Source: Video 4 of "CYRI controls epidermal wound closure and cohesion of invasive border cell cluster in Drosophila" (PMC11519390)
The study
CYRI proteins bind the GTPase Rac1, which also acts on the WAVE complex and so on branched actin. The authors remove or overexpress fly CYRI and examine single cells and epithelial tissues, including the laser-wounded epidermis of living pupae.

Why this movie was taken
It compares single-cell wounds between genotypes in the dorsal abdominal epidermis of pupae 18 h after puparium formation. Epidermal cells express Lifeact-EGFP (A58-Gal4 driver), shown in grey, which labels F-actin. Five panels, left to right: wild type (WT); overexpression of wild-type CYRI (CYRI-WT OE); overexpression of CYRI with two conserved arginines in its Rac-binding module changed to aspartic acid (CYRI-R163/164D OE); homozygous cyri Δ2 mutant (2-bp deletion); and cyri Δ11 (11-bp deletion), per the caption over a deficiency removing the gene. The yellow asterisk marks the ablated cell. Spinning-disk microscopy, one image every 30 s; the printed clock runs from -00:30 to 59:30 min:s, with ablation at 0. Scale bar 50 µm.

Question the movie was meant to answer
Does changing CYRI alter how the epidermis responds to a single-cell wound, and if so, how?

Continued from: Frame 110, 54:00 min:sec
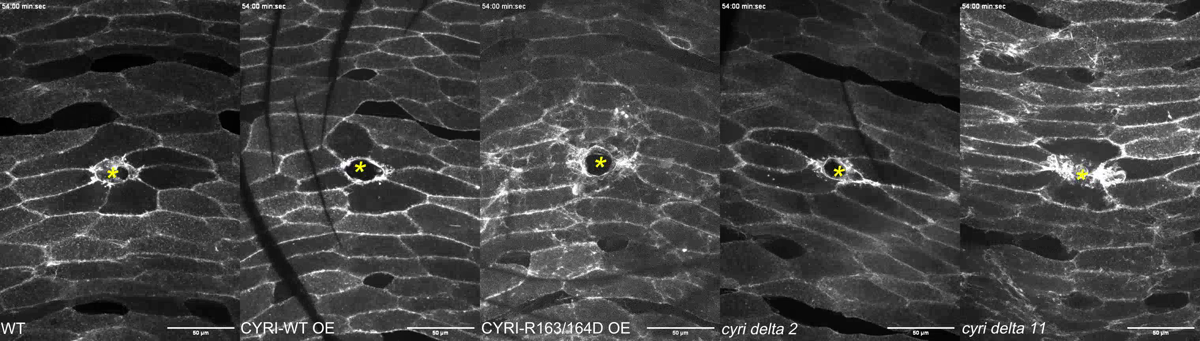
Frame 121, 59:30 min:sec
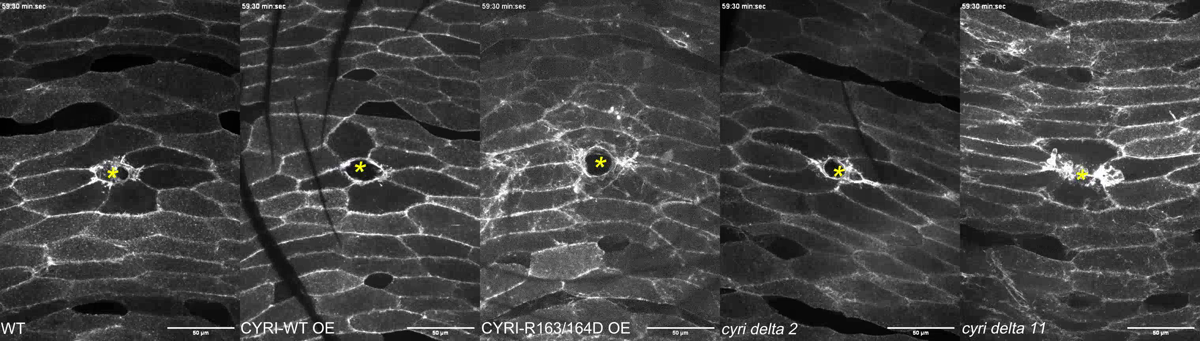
Edge neighbours end the hour still remodelling F-actin, with almost no further closure. In Δ11, the fan of rounded loops collapses into clumps at both ends of the filled wound, as expected of blebs or ruffles that retract, though resealing remains unproven. In wild type, the faint loop above the rim collapses by about 57:30, while a round pocket stays open. R163/164D keeps scattered tufts and an opening that is now circular and at least a fifth larger than at 31:30. CYRI-WT OE keeps its opening, and Δ2 its small round gap.

Altered CYRI therefore coincides with a different pace of early closure as well as different actin organisation. Counted from 1:30, the gap took about 5 min after ablation to halve in R163/164D, 6-8 min in Δ2 and Δ11, 12-14 min in wild type and about 25 min in CYRI-WT OE. Both mutants thus closed faster than wild type at first, and extra CYRI slowed closure, as expected if CYRI restrains Rac-driven protrusion. If R163/164D were merely inactive, its neighbours should resemble wild type; their rapid, widespread protrusion hints that it may interfere with endogenous CYRI. The early rate does not predict the end, since R163/164D stalled and only Δ11 filled. Each is one wound, so replicates are needed.

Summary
The pupal epidermis repairs a lost cell by turning its neighbours' actin toward the gap. Ablation at 0:00 removed much of the target's Lifeact, and by 2:30 neighbours in every genotype had lined the edge with F-actin. In R163/164D a surface response travelled outward at roughly 15 µm per minute, reaching cells 45-60 µm away by 3:30-4:00; it was milder in CYRI-WT OE and Δ2 and almost absent in wild type. Between 2:30 and 10:30, close-set spikes merged into broad fringes that filled the gaps, most strongly in R163/164D and Δ11, while their outlines held. From 10:30 the rims also drew inward, in wild type first and in CYRI-WT OE mainly from 16:30 to 24:00, so contraction or neighbour spreading contributed too. Δ11 was largely filled by 24:00-31:30 and then formed rounded, bleb-like loops; the others kept openings at 59:30. Filling does not prove resealing.

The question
Yes, within the limits of one wound each. Gap area fell to half its 1:30 value at about 5 min in R163/164D, 6-8 min in Δ2 and Δ11, 12-14 min in wild type and about 25 min in CYRI-WT OE. At 10:30, CYRI-WT OE neighbours form a thin, smooth rim around a wide gap, whereas Δ2 and Δ11 neighbours build thick, spiky fringes. Both alleles agree, and overexpression does the opposite, which fits CYRI restraining Rac-driven protrusion. In the study's companion recordings, arp2 and arp3 knockdown leaves a smooth rim that closes slowly, resembling CYRI-WT OE; wave knockdown still allows thin, separate spikes, so the broad fringe, not spikes alone, points to WAVE and Arp2/3. R163/164D lacks the slow, thin-rim response, supporting a need for Rac binding, but it closes faster than wild type at first, which simple inactivity does not explain. Initial wound size and shape differ, and early speed does not predict final closure.

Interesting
1. Cells bordering the wound lose 20-30% of their surface Lifeact by 24:00 in wild type, CYRI-WT OE, Δ2 and Δ11, while borders stand out later. R163/164D neighbours show no net loss and end brighter. Cells may move actin from surface to edge, or thin as they stretch, and R163/164D may keep making surface actin. The pattern is clear, the cause uncertain. Image a membrane marker and myosin with Lifeact, including depth.

2. The last opening becomes round in wild type, Δ2 and R163/164D. In a companion recording of cyri mutants with and without R163/164D, a similar round opening sits where a dark spot appeared at ablation. Debris or a laser scar may block the edges, so the R163/164D 'stall' need not be failed protrusion. Confidence is moderate. Vary the laser spot and image the dead cell and overlying cuticle.

3. In R163/164D, tufts appear several cells from the wound, although borders were plain at -00:30. The mutant protein might disrupt endogenous CYRI, letting a damage signal trigger widespread Rac activity. In the companion recording, R163/164D in cyri mutants shows little distant tufting, which would fit a need for endogenous CYRI, or a difference in expression level. The pattern is clear here, the mechanism speculative. Image unwounded controls and a Rac sensor at matched expression.

